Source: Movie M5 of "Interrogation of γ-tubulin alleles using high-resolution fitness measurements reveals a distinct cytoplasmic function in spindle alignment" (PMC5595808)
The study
The authors compare budding yeast carrying different phosphomimetic γ-tubulin mutations, using genetic interaction screens and live imaging of the metaphase spindle.

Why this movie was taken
The text cites M2–M5 as wild-type examples, the reference for the γtub-Y362E mutant (M6–M9). The caption gives only the movie number, and which spindle-length group this cell belongs to is not stated. A living cell was imaged by spinning-disk confocal at 25 °C. The spindle pole bodies, one at each end of the spindle, carry Spc42-Cerulean; microtubules are not shown. Poles were tracked in 3D. The green and red circles presumably mark the two tracked poles; which colour is the old pole is not stated. The magenta line is presumably the hand-drawn bud neck. One stack every 10 s; the printed clock runs from 10 to 610 s. No scale bar.

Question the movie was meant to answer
How do the two spindle poles move relative to each other and to the bud neck over ten minutes in a wild-type cell?

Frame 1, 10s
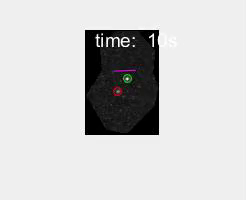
This budding yeast cell has to place its spindle so that one set of chromosomes passes through the narrow neck into the bud. A spindle pole body, embedded in the nuclear envelope, sits at each end of the spindle. On its nuclear face, γ-tubulin complexes nucleate the microtubules that hold the chromosomes and, with kinesin-5 motors and crosslinkers, set spindle length. On its cytoplasmic face they nucleate astral microtubules, which other work shows are guided along actin cables by Kar9 and myosin V or pulled by cortical dynein. Spc42 is a core pole component, so the two Spc42-Cerulean spots report the poles, while microtubule forces must be inferred from their motion. This wild-type cell supplies the baseline for asking whether a γ-tubulin mutation alters those movements.

The poles have already separated, and both lie on the same side of the neck, presumably in the mother, with one close to the neck and the other deeper. Their short separation suggests a bipolar, pre-anaphase spindle, tilted roughly 40° from the mother–bud axis in this view. The neck-proximal pole is brighter, perhaps because it holds more labelled Spc42 or lies nearer focus; brightness alone cannot identify the old pole.

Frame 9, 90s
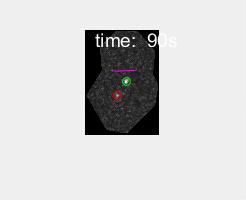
The spindle moves as a unit a little deeper into the mother while its poles stay almost the same distance apart, so this looks like repositioning of a metaphase-length spindle rather than elongation. Both Spc42-marked poles back away from the neck by about a quarter of a spindle length between 10 and 30 s, and then hold roughly that depth. A shared shift like this probably comes from astral microtubules pushing or pulling on the nucleus, perhaps through a brief loss of bud-directed pull or microtubules growing against the cortex near the neck. Nuclear drift could look the same.

At 60–70 s the spindle briefly swings to little more than 20° from the mother–bud axis, mainly as the leading pole slides sideways, then returns to about 33° by 80 s, so alignment has not been gained. The steady pole spacing, at least in this projection, fits outward kinesin-5 force balanced by tension from attached chromosomes. The deeper pole briefly matches the other in brightness at 40 s, so focus probably contributes to their unequal signals.

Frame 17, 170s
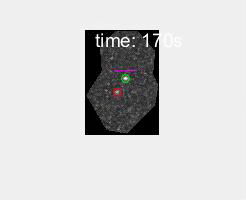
The spindle makes a brief excursion toward the bud and then partly slides back, still as one unit. Both Spc42-marked poles start approaching the neck after about 100 s and move fastest between 120 and 130 s. By then, the leading pole has roughly halved its distance to the neck without crossing it. Both poles retreat by 160 s, yet stay slightly closer to the neck than at 90 s.

Pole spacing barely changes, so the force acts on the spindle and nucleus together rather than driving the poles apart. A likely source is a bud-directed astral microtubule pulled along actin by Kar9–myosin V, or shortening while held at the neck or bud cortex. Its release, or pushing by another microtubule, could explain the retreat. With microtubules unlabelled, passive nuclear movement remains possible. The tilt persists at roughly 30°, so this pull brought the spindle nearer without aligning it.

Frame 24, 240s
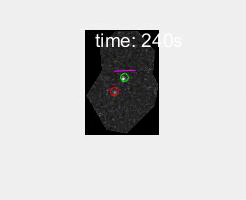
The spindle now stays parked just on the mother side of the neck instead of making another excursion. From 170 to 240 s the leading Spc42-marked pole keeps almost the same short distance from the neck, and the deeper pole starts and ends at nearly the same depth. The retreat after the 120–130 s approach has therefore stopped, which suggests that bud-directed astral forces are now roughly balanced by opposing microtubule pushing, drag on the nucleus, or both. A lull in microtubule contacts with the cortex would look the same.

The balance is not perfectly still. Between 200 and 210 s the spindle swings about 8° away from the mother–bud axis, as the two poles shift sideways in opposite directions and both edge briefly toward the neck. It stays near 38° through 220 s and then eases back to about 32°. A brief sideways pull or push on the astral microtubules of either pole could do this, and so could rocking of the nucleus. Pole spacing stays constant, with no sign of anaphase elongation, so the spindle is near the neck, still tilted by more than 30°, and apparently still at metaphase.

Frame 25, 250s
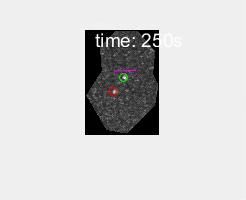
The spindle stays parked on the mother side of the neck, with little movement in these 10 s. Both Spc42-marked poles edge toward the neck by only about a twentieth of the spindle's length, with spacing and tilt nearly unchanged. The metaphase spindle is therefore still essentially holding its length and angle, and any net bud-directed pull is slight. The balance of forces suggested earlier probably persists, although a single 10 s step cannot separate balanced forces from a pause in cortical contacts.

The deeper pole looks brighter, but the whole cell's background rises with it, so this probably reflects display scaling or focus rather than Spc42 being added to that pole. Spc42 is a stable part of the pole core, and a real gain within 10 s would be unexpected.

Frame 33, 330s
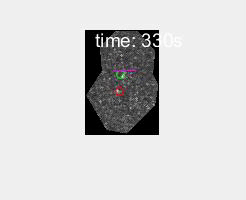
The spindle now turns gradually toward the mother–bud axis while staying on the mother side of the neck, gaining alignment that the earlier approach did not give it. The deeper Spc42-marked pole swings sideways about twice as far as the leading pole, bringing it more nearly behind. The leading pole closes about a third of its distance to the neck by 270–300 s, then slips back slightly. The tilt falls from about 36° at 250–260 s to about 31° at 270 s, holds until about 290 s, and then declines to roughly 20° at 330 s, where both poles are dim but traceable.

The leading pole thus behaves roughly like a pivot, perhaps held by astral microtubules reaching into the bud, while tension through it or pushing by the deeper pole's microtubules turns the spindle. Nuclear rotation could look the same. Projected pole spacing rises slightly around 260–270 s and then falls by some 15% to about its starting value by 310–330 s. That could be a metaphase length fluctuation, or the spindle tipping out of the imaging plane as it turns, but it is not anaphase elongation.

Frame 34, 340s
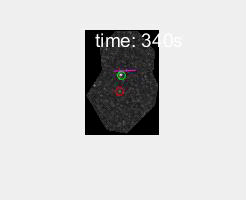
The spindle snaps round to lie almost along the mother–bud axis, still just on the mother side of the neck. Its tilt drops from about 20° to roughly 5° in this single 10 s step, as much as it gained over the previous minute or more. The two Spc42-marked poles slide sideways by similar amounts in opposite directions, so this last turn is centred near the middle of the spindle instead of on the leading pole. The leading pole stays close to the neck without crossing it, and the deeper pole keeps its depth, so the spindle has gained orientation rather than entering the bud.

A quick rotation like this fits a sudden sideways pull on astral microtubules at one pole, or rotation of the whole nucleus. In other wild-type budding yeast cells, rapid spindle movements toward the bud likewise occur as rotations as well as translations [PMC3983083]. Pole spacing is nearly unchanged, so there is no convincing anaphase elongation. The leading pole stands out again as the background darkens, most likely through focus and display scaling rather than Spc42 gain.

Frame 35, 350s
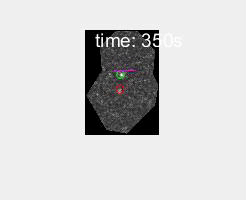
The spindle keeps the alignment it has just gained, lying within about 5–10° of the mother–bud axis and still on the mother side of the neck. A second consecutive frame with this orientation, with both Spc42-marked poles visible, makes the turn more convincing as a real reorientation rather than a tracking error. Both poles may have edged slightly toward the neck, but the shift is only a few percent of the spindle's length and comparable to the scatter of the tracking marks, so it does not yet count as a new bud-directed pull.

Pole spacing is unchanged by the spots themselves, so the spindle still appears to be at metaphase length. Astral microtubules from the leading pole are probably still holding it toward the bud, although a nucleus simply at rest after rotating would look the same. The deeper pole is brighter, but so is the whole cell's background, which again points to display scaling or focus.

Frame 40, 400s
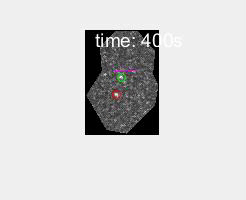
The spindle slips back from the neck into the mother and loses part of the alignment it had gained. By 400 s, when both Spc42-marked poles are clear, the leading pole has retreated by roughly a tenth to a sixth of a spindle length since 350 s, and the deeper pole by somewhat more. The tilt returns first, from about 5° at 360 s to roughly 10° at 370 s and about 15° by 380–390 s. Most of the retreat comes in the single step from 380 to 390 s, although one pole is dim in each of those frames.

The hold on the leading pole suggested earlier was therefore temporary. Its bud-directed astral microtubules may have detached or shortened away from the cortex, or microtubules pushing on the cortex may have driven the nucleus back; passive nuclear drift is also possible.

The poles look perhaps 10% farther apart, in projection. This could be a small metaphase length fluctuation or the spindle lying flatter in the imaging plane, and is too small to indicate anaphase.

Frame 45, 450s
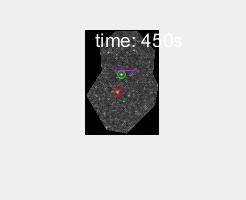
The spindle recovers the ground it had just lost, moving back toward the bud as a unit but still stopping on the mother side of the neck. By 450 s the leading Spc42-marked pole has cut its distance to the neck by between a third and a half, close to where it sat at 350 s, and the deeper pole has followed most of the way. The advance is gradual over 50 s, slower than the one-step retreat between 380 and 390 s. This would fit a renewed bud-directed pull on astral microtubules, through Kar9–myosin V transport or shortening at the cortex, although relaxation of the nucleus back toward a resting position could look similar.

The deeper pole does most of its moving by about 430 s, while the leading pole edges closer afterward. Projected pole spacing therefore dips by about 10% and recovers, which gives no sign of anaphase. Tilt falls below 10° at 420 s, jumps to nearly 20° at 440 s as the leading pole slides sideways, and ends near 13°. The spindle keeps much of its alignment while rocking about it.

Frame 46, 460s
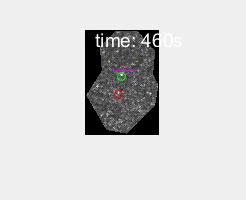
The spindle has probably just paused near the neck, with no convincing movement in these 10 s. The leading Spc42-marked pole keeps nearly the same short distance from the neck, and the deeper pole sits only slightly farther into the mother, by a few percent of the spindle's length. The tracking marks shift deeper by more than this, but they no longer coincide in time with the spots, so the position here is read from the spots.

The advance that ended at 450 s has therefore at least stalled. The bud-directed pull on astral microtubules may have come into balance with pushing microtubules and drag on the nucleus, or cortical contact may have lapsed without the nucleus yet drifting back. Pole spacing and the roughly 10° tilt are unchanged within scatter, which fits a spindle still holding metaphase length and most of its alignment.

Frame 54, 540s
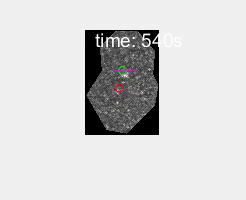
The spindle holds near the neck and, from about 500 s, begins to rock, without any lasting advance toward the bud by 540 s. From 460 to 500 s both Spc42-marked poles keep nearly the same depth and the tilt stays near 10°. It then reads roughly 17°, 11°, 24°, 3° and 21° in successive frames from 500 to 540 s. The larger swings come mainly from the leading pole sliding sideways along the neck. At 530 s both poles also appear to edge neckward as the spindle lines up with the mother–bud axis, though the leading spot is faint. By 540 s this is undone, and the leading pole is still clearly inside the mother.

Bud-directed astral microtubules sweeping across the neck or cortex could swing the leading pole this way while keeping it close; in other wild-type cells astral microtubules do pivot around the poles, mainly through the Kar9 pathway [PMC3983083]. Nuclear rocking would look similar. Projected pole spacing is somewhat longer than before, about 10% at its largest, near 510–520 s, and fluctuates. This fits a metaphase spindle changing length or tipping toward the imaging plane, with no sign of anaphase elongation through the neck.

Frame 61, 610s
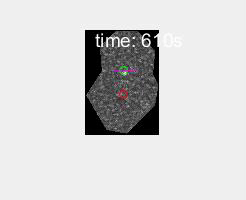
The spindle first makes a real advance to the neck, and then seems to lengthen modestly as the deeper pole moves back into the mother while the leading pole stays there. Between 540 and 550 s both Spc42-marked poles step toward the neck by about a sixth of a spindle length, putting the leading pole at its mother-facing edge. At 560 s the deeper pole is distinct and nearer still, while the leading pole is not visible and may lie hidden under the drawn neck line. From 570 to 610 s the leading pole is back at the mother-facing edge, without clear entry into the bud. The deeper pole withdraws by about a quarter of a spindle length between 570 and 580 s, and its faint signal then stays deep, making projected spacing roughly 15–25% larger than at 550–570 s.

Outward kinesin-5 sliding or mother-directed astral force could stretch the spindle this way while bud-directed astral microtubules hold the leading pole. A tipped spindle flattening into the imaging plane could look the same. Spacing shows no clear further growth from 580 to 610 s, and is only slightly larger than around 520 s, so a metaphase fluctuation is likelier than anaphase, although its very start cannot be excluded. The spindle ends nearly aligned with the mother–bud axis, poised at the neck.

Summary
A budding yeast cell must bring its spindle to the neck and point it into the bud before anaphase. Known astral pathways, Kar9–myosin V and dynein, supply the positioning forces, while kinesin-5 and chromosome tension set spindle length. Here only the Spc42-marked poles are visible, so forces are inferred.

The spindle starts in the mother, tilted nearly 40° from the mother–bud axis. It backs away from the neck by 30 s, lunges bud-ward at 120–130 s and partly retreats by 160 s. It is then parked, still tilted, until about 240 s, apart from a small swing at 210–220 s. Between 250 and 330 s it turns gradually to about 20°, mostly by the deeper pole moving, and then snaps to about 5° in one 10 s step. It slips back, mainly at 380–390 s, and recovers by 450 s. It rocks by up to 20° between successive frames at 500–540 s and steps to the neck's mother side at 550 s. Projected spacing is steady for about 350 s, drifts up with fluctuations, and steps up at 580 s. No clear entry into the bud or anaphase is seen.

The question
The poles move mostly together, advancing and retreating relative to the neck, while the same pole leads throughout. The net result is alignment and approach: the leading pole moves from about half a spindle length away to the neck edge, while the deeper pole ends about a fifth of a spindle length deeper than it began. Relative to the first minutes, projected spacing is about 10% larger by 450 s and about 30% larger at 580–610 s.

The movie answers partly. Frames at 10, 240, 340 and 450 s show the alignment and approach well. The final lengthening is weak, because the deeper spot is barely visible at 610 s and tilt in depth is hidden. The printed tracking marks run about one frame ahead of the spots from roughly 190 s and two frames ahead by about 490 s, so late positions must be read from the spots or from marks shifted in time.

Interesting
First, alignment and approach are separable: the 120–130 s advance leaves the tilt, and the later turn happens with little change in depth, partly as a sudden rotation about the spindle's middle. Different astral contacts might turn and pull the spindle. In other wild-type cells, rapid bud-ward translations or rotations are sometimes followed by similar retractions [PMC3983083]. Confidence is moderate; imaging labelled microtubules in wild-type, *kar9Δ* and *dyn1Δ* cells would test it.

Second, the largest spacing increase follows the leading pole's arrival at the neck by about 30 s, on top of a slower upward drift. Astral tension could stretch a metaphase spindle, or anaphase could be starting. Wild-type pre-anaphase spindles have been reported to grow at only about 0.15 nm per second [PMC7895971], probably a few percent of spindle length in ten minutes, so steady growth alone seems too slow. Confidence is low, since flattening into the imaging plane would look similar. The 3D tracks, longer imaging and a securin or separase-activity reporter could decide.

Third, the bud-facing pole is the brighter one in nearly all frames of the first half and in most later ones. It may be the old pole, carrying more mature fluorophore or more Spc42, as wild-type old poles usually go to the bud. Confidence is low, because focus varies and the deeper pole matched or exceeded it at 40 s and in several later frames. Summed 3D intensities alongside a slow-maturing Spc42 tag that marks pole age would test this.

